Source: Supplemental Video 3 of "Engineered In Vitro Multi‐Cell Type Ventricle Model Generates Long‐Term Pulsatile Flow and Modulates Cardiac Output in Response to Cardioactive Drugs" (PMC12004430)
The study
The authors seed heart muscle cells (cardiomyocytes), differentiated from a human induced pluripotent stem cell line (NP0040-8), onto a thin hemispherical silicone (PDMS) membrane coated with polydopamine and laminin 511 E8 fragments. The membrane is kept in a custom bioreactor as a model of the left ventricle. Cardiomyocytes are grown alone or with cardiac fibroblasts or cardiac endothelial cells.

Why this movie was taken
The text mentions brightfield and calcium fluorescence videos of the engineered ventricle with cardiomyocytes alone. This file has no descriptive caption; it is a single-panel fluorescence view shown in cyan, so it is most likely the calcium recording, in which brightness would report calcium level. The calcium indicator, culture day, frame interval and any treatment are not given. No drug is mentioned for this movie. Scale bar 1000 µm. No clock is printed.

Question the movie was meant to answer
Does the calcium signal in the cell layer change over time, and how is any change distributed across the field and in time?

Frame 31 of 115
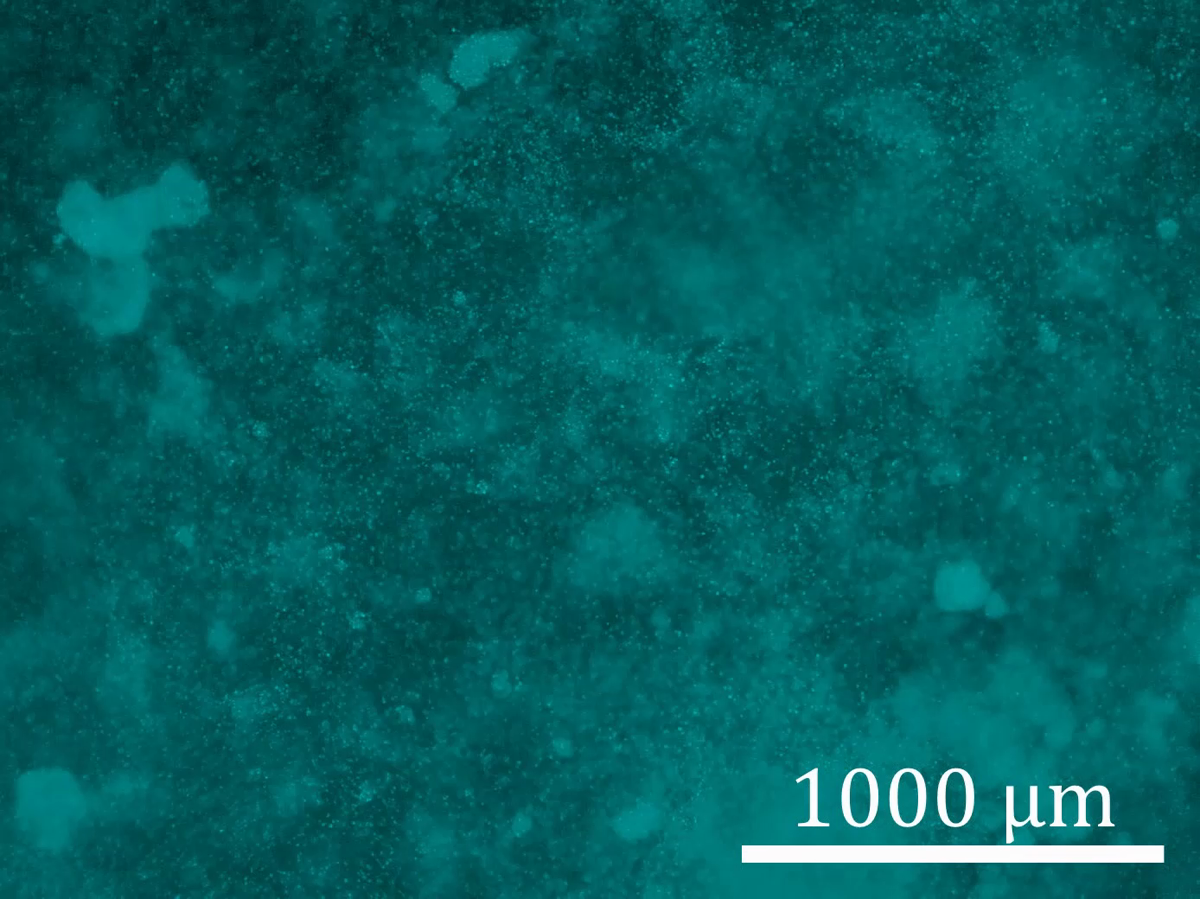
The tissue is a layer of human iPSC-derived cardiomyocytes held by laminin on a thin, flexible silicone membrane that models the left ventricular wall. The file's opening title names the stain as Hoechst and says that this piece of membrane floats in air and is shown in real time, although the frame interval is not given. Hoechst dyes enter living cells and bind the minor groove of DNA [PMC3187808], so the signal marks nuclei and does not report calcium. The nuclei instead serve as markers of movement: if cardiomyocytes shorten, they should drag their nuclei and the suspended membrane with them.

The layer fills a field about 3 mm across, unevenly. Fine puncta about 8 to 9 µm wide are probably nuclei in focus; diffuse patches are probably nuclei above or below focus, because the tissue is thick or the membrane curved. Dense aggregates, the largest about 350 µm across, are probably piled-up cells or clumps with much DNA, perhaps including dead cells. Hoechst stains every nucleus, so it cannot by itself tell cardiomyocytes from other cells. In working cardiomyocytes, calcium released at each action potential binds troponin C and permits crossbridge force, and its removal by SERCA and the sodium-calcium exchanger allows relaxation. One frame cannot show whether the layer is resting or contracting; displacement of the nuclei will.

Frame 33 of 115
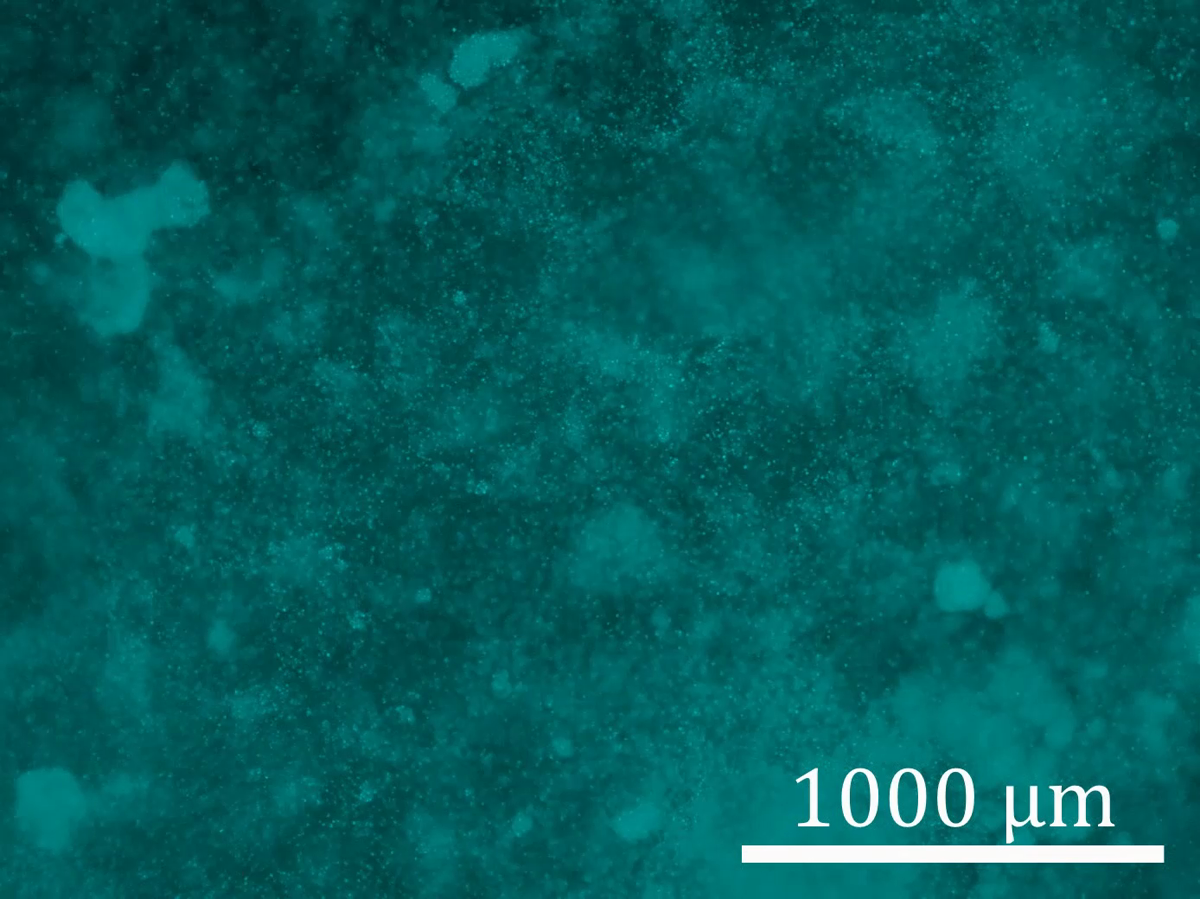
The cardiomyocyte layer is at rest: clusters and aggregates keep their positions to within about 1 to 2 µm, so no contraction is visible in this interval. The signal does fall by about 2% overall, most in the thin, dim layer around and beyond the large aggregate (up to about 5%), while the aggregate itself loses less than 1%.

Because Hoechst marks DNA, this dimming cannot be read as calcium leaving the cytosol, and the amount of DNA in nuclei does not change so fast. Bleaching would be expected to dim the bright aggregate by a similar fraction, and it does not. A small loss of background light, or video compression settling just after the title, fits better because the dimmest regions lose most and the fine nuclei lose some contrast at the same step. The interval therefore gives a resting position for the tissue, against which a beat could be recognised.

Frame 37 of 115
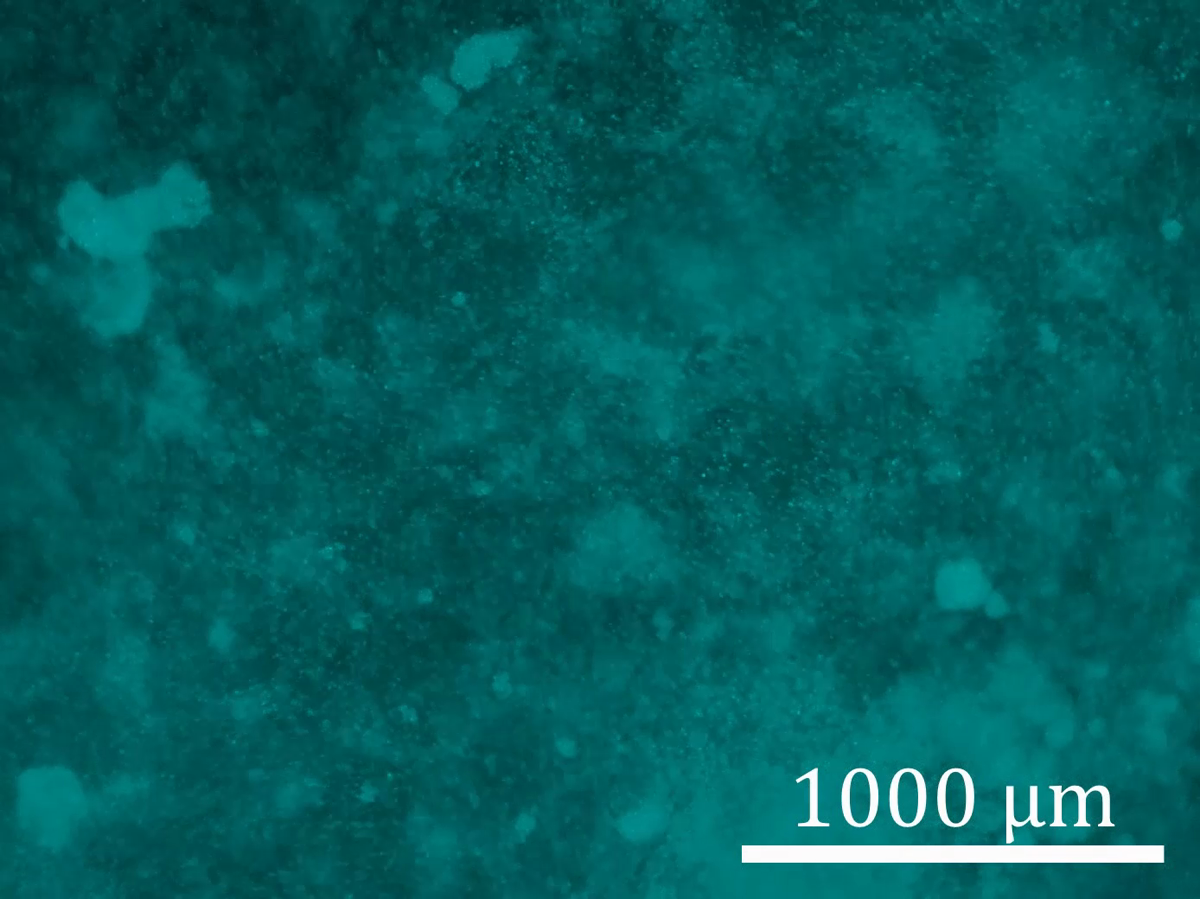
The cardiomyocyte layer probably contracts here. It is almost still through frame 36, when a few clusters have shifted by 1 to 2 µm. By frame 37 the cluster at the margin farthest from the large aggregate has moved about 9 µm farther away, a diffuse patch just below the large aggregate has moved about 5 µm the opposite way, and the large aggregate itself only about 2 µm. A rigid stage jolt would move everything alike; instead the sheet stretches, as expected if cells shorten in some regions and pull their neighbours through a membrane that floats free in air.

In cardiomyocytes, calcium bound to troponin C frees actin for myosin, so shortening normally follows a calcium rise by tens of milliseconds. Hoechst cannot show that rise. Many nuclei smear into short streaks or fade at the same moment, probably from motion during the exposure and from tissue bulging out of focus, with compression adding to it. The movement appears across much of the field in one step, which could reflect well-coupled cells or simply mechanical drag.

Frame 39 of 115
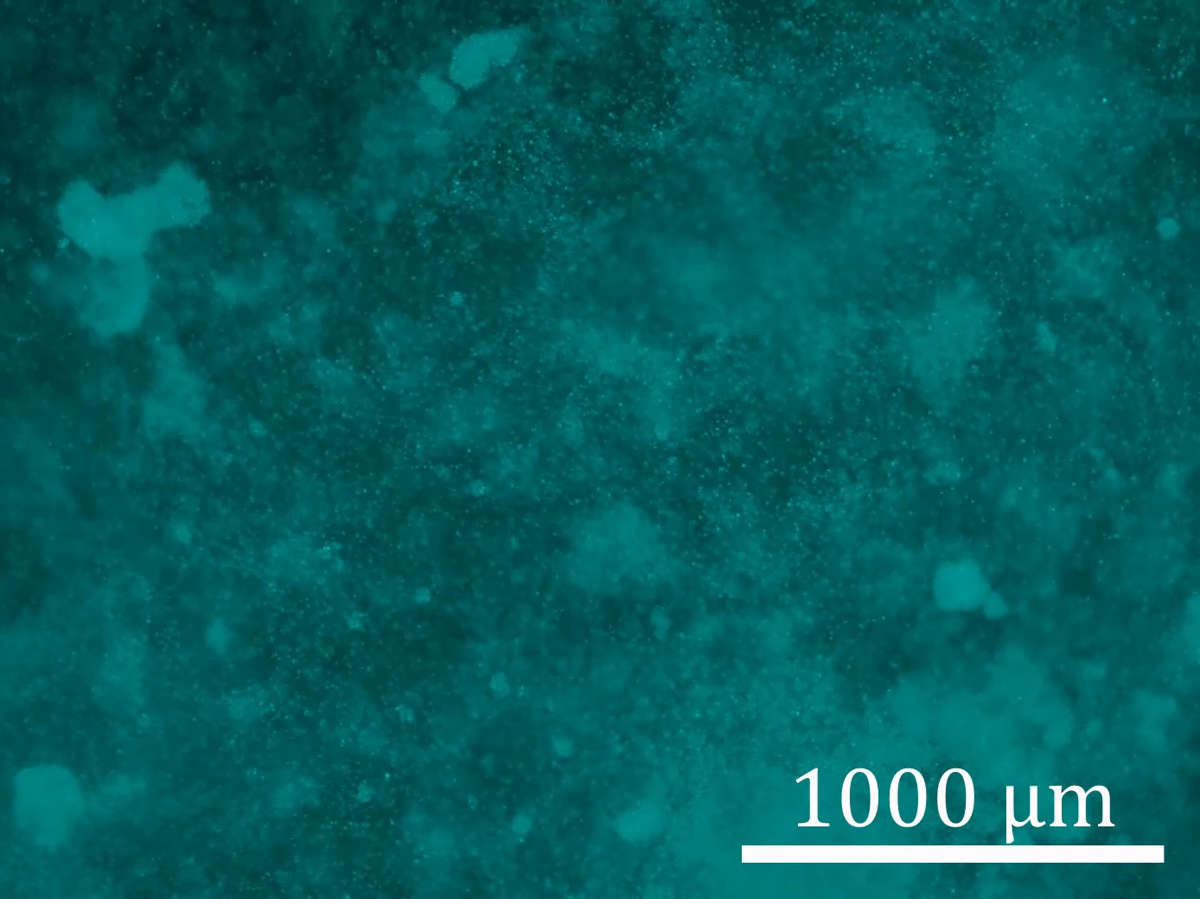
The contracting layer moves into a second phase of the beat. Frame 38 repeats frame 37; by frame 39 the cluster at the far margin has come back by about 8 µm to near its resting place, while clusters below and beyond the large aggregate have shifted 3 to 5 µm toward that aggregate's side. The lower-corner aggregate also moves about 5 µm that way, and the large aggregate hardly moves.

The far margin is thus recoiling, as expected when crossbridges detach or the pull on it ends. The tissue nearer the large aggregate is instead displaced by 6 to 8 µm past its resting position. That could mean that cells there shorten later, or that the suspended membrane rebounds past rest; the nuclei alone cannot separate these.

More nuclei are discrete points again, as expected if the tissue now moves less during each exposure. The change in their contrast says nothing about calcium.

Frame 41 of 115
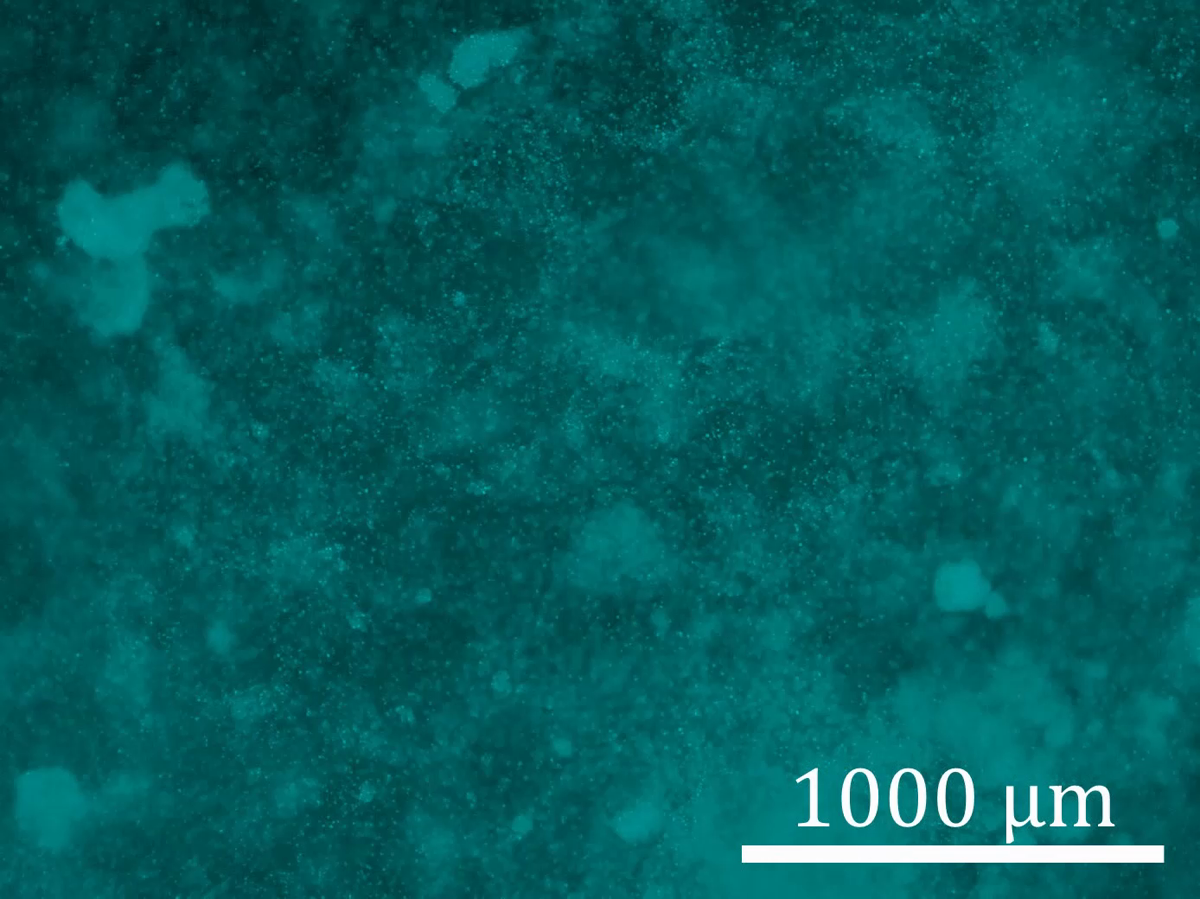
The cardiomyocyte layer finishes the beat and relaxes. Clusters below the large aggregate, which had been drawn 6 to 8 µm toward its side, now move back the opposite way, mostly by frame 40, and by frame 41 nearly all tracked clusters lie within 1 to 2 µm of where they rested before the beat. The large aggregate barely moves. Because the tissue returns to its starting position, this is the end of relaxation rather than peak shortening: crossbridges have probably detached, as happens when SERCA and the sodium-calcium exchanger lower calcium, and the stretched membrane has sprung back.

More nuclei stand out and the gaps between them look darker, because the tissue is nearly still and perhaps back in focus. Hoechst does not dim when calcium falls, so this sharpening is not evidence of calcium removal. The return is complete and reversible, which argues against drift of the membrane.

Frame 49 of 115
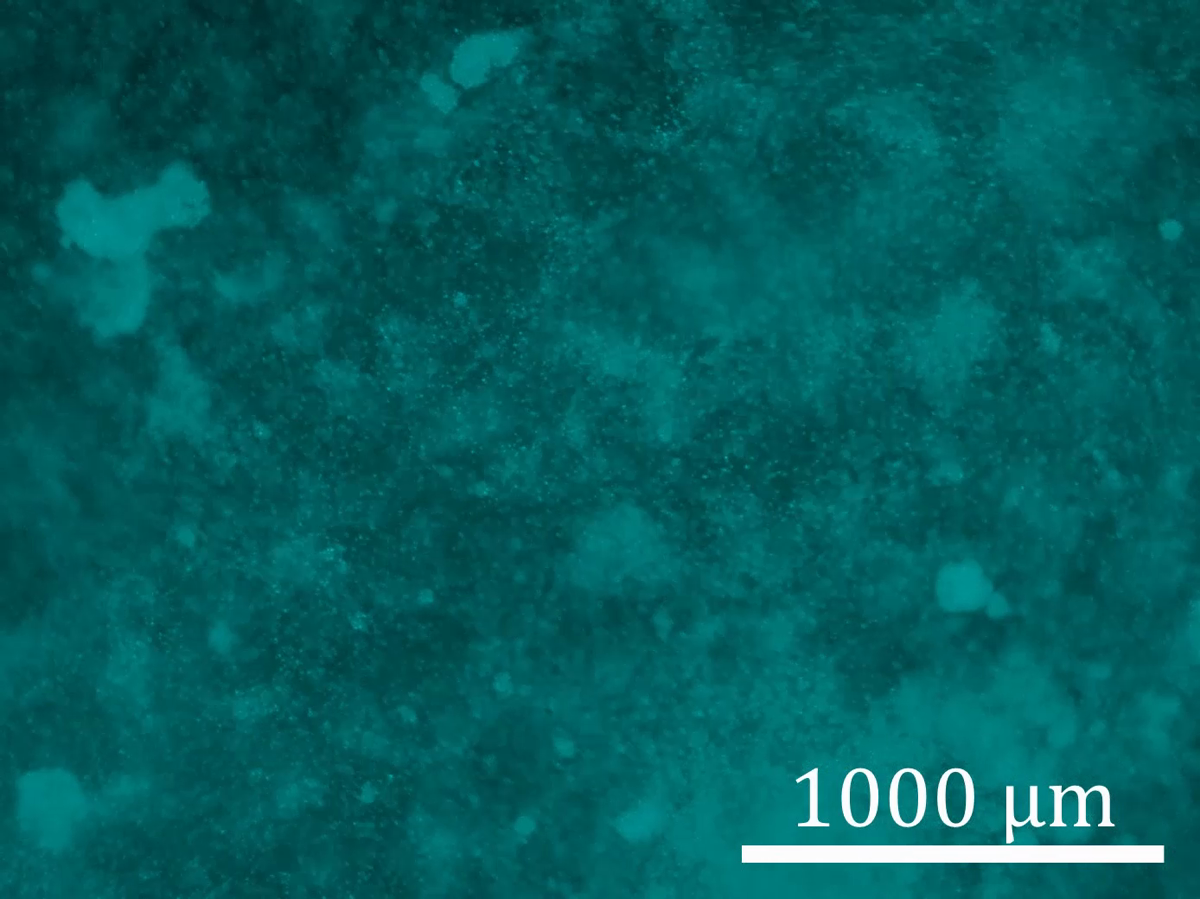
The cardiomyocyte layer starts a second beat. It rests almost unchanged from frame 43 to frame 48, then at frame 49 clusters across the side away from the large aggregate move 3 to 7 µm farther from it, in the same direction as the first stroke at frame 37. The large aggregate and the patch just below it stay within about 1 µm. Again the sheet stretches rather than sliding rigidly, probably because shortening cells pull their neighbours through the suspended membrane.

The repeat comes about 12 frames after the first stroke, and the rest between them is longer than the movement. That fits spontaneous, pacemaker-like firing, common in iPSC-derived cardiomyocytes, although two events do not establish a rhythm and an outside drive on the membrane could also move it.

Many nuclei smear or fade as the stroke begins, as expected from motion and a shift out of focus. Calcium should rise just before shortening, but a nuclear stain cannot show it.

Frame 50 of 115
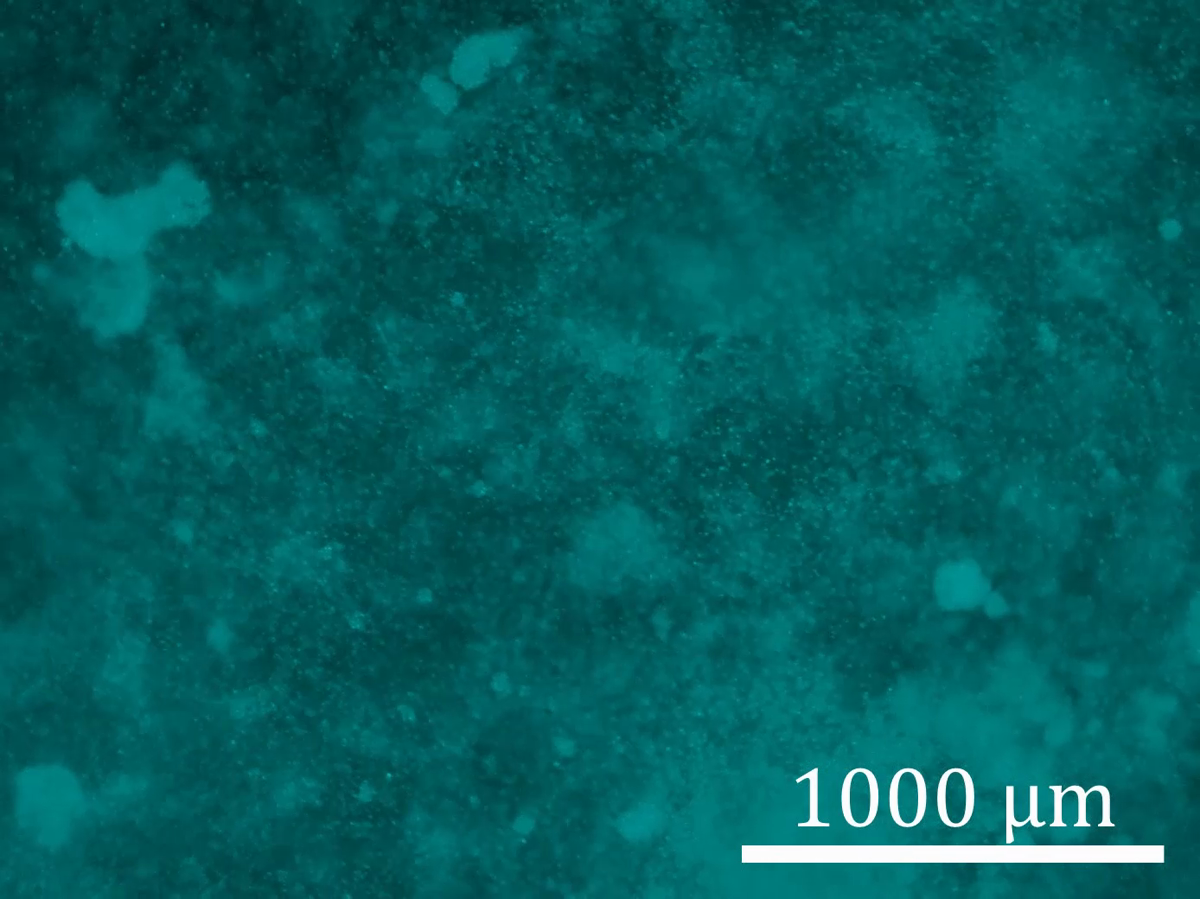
The second beat passes into its next phase, in which different parts of the cardiomyocyte layer move differently. Within one frame, clusters below and beyond the large aggregate shift about 7 to 8 µm toward that aggregate's side, passing their resting position, while the cluster at the far margin stays about 6 µm out in the other direction. The rounded aggregate comes back by only 3 to 4 µm, to near its resting place, and the large aggregate barely moves. The tissue between the middle of the sheet and the far margin is therefore pulled apart, so this is not simple recoil of the whole sheet.

A likely reading is that cells nearer the large aggregate now shorten, or are drawn toward the poorly moving corner, while the far margin is still held outward. A rebound of the suspended membrane past rest could also contribute. The first beat had shown the same two steps, outward then back past rest near the large aggregate.

Nuclei sharpen in some regions and stay blurred in others, which fits staggered motion or a membrane whose focus changes as it deforms.

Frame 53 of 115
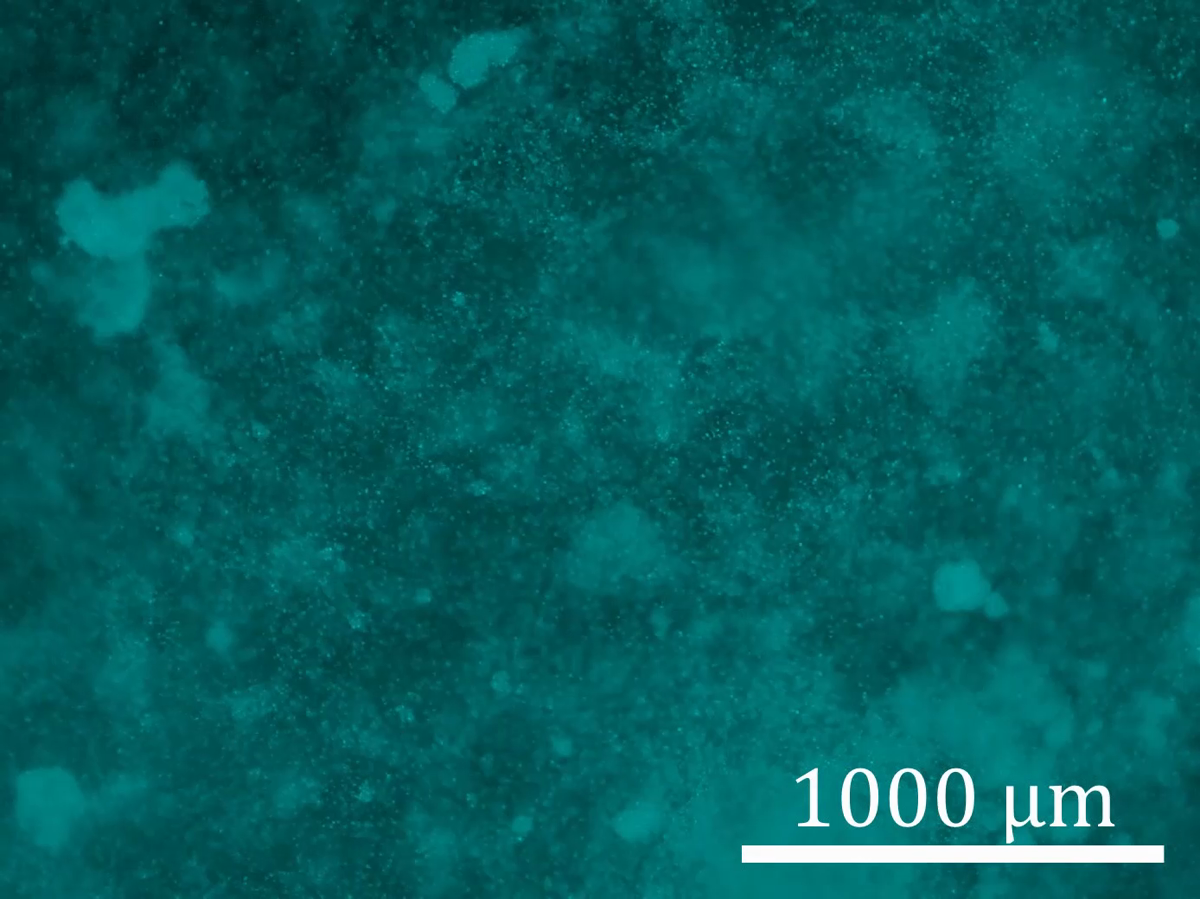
The cardiomyocyte layer completes its second beat and comes to rest, but not by a single one-way movement. The cluster at the far margin springs back about 6 µm to its resting place by frame 51. Clusters below the large aggregate are still about 6 µm past rest then, and move back away from that aggregate's side by 4 to 6 µm by frame 53, ending within about 2 µm of rest. The large aggregate stays in place.

The far margin thus relaxes first and the tissue nearer the large aggregate later, in the same order as the first beat. Staggered crossbridge detachment, or a suspended membrane settling after overshoot, could produce this.

Below the large aggregate the nuclei keep sharpening as movement dies away, through reduced blur, refocusing or compression recovery. The Hoechst signal carries no information about calcium removal, so relaxation is read from the returning positions alone.

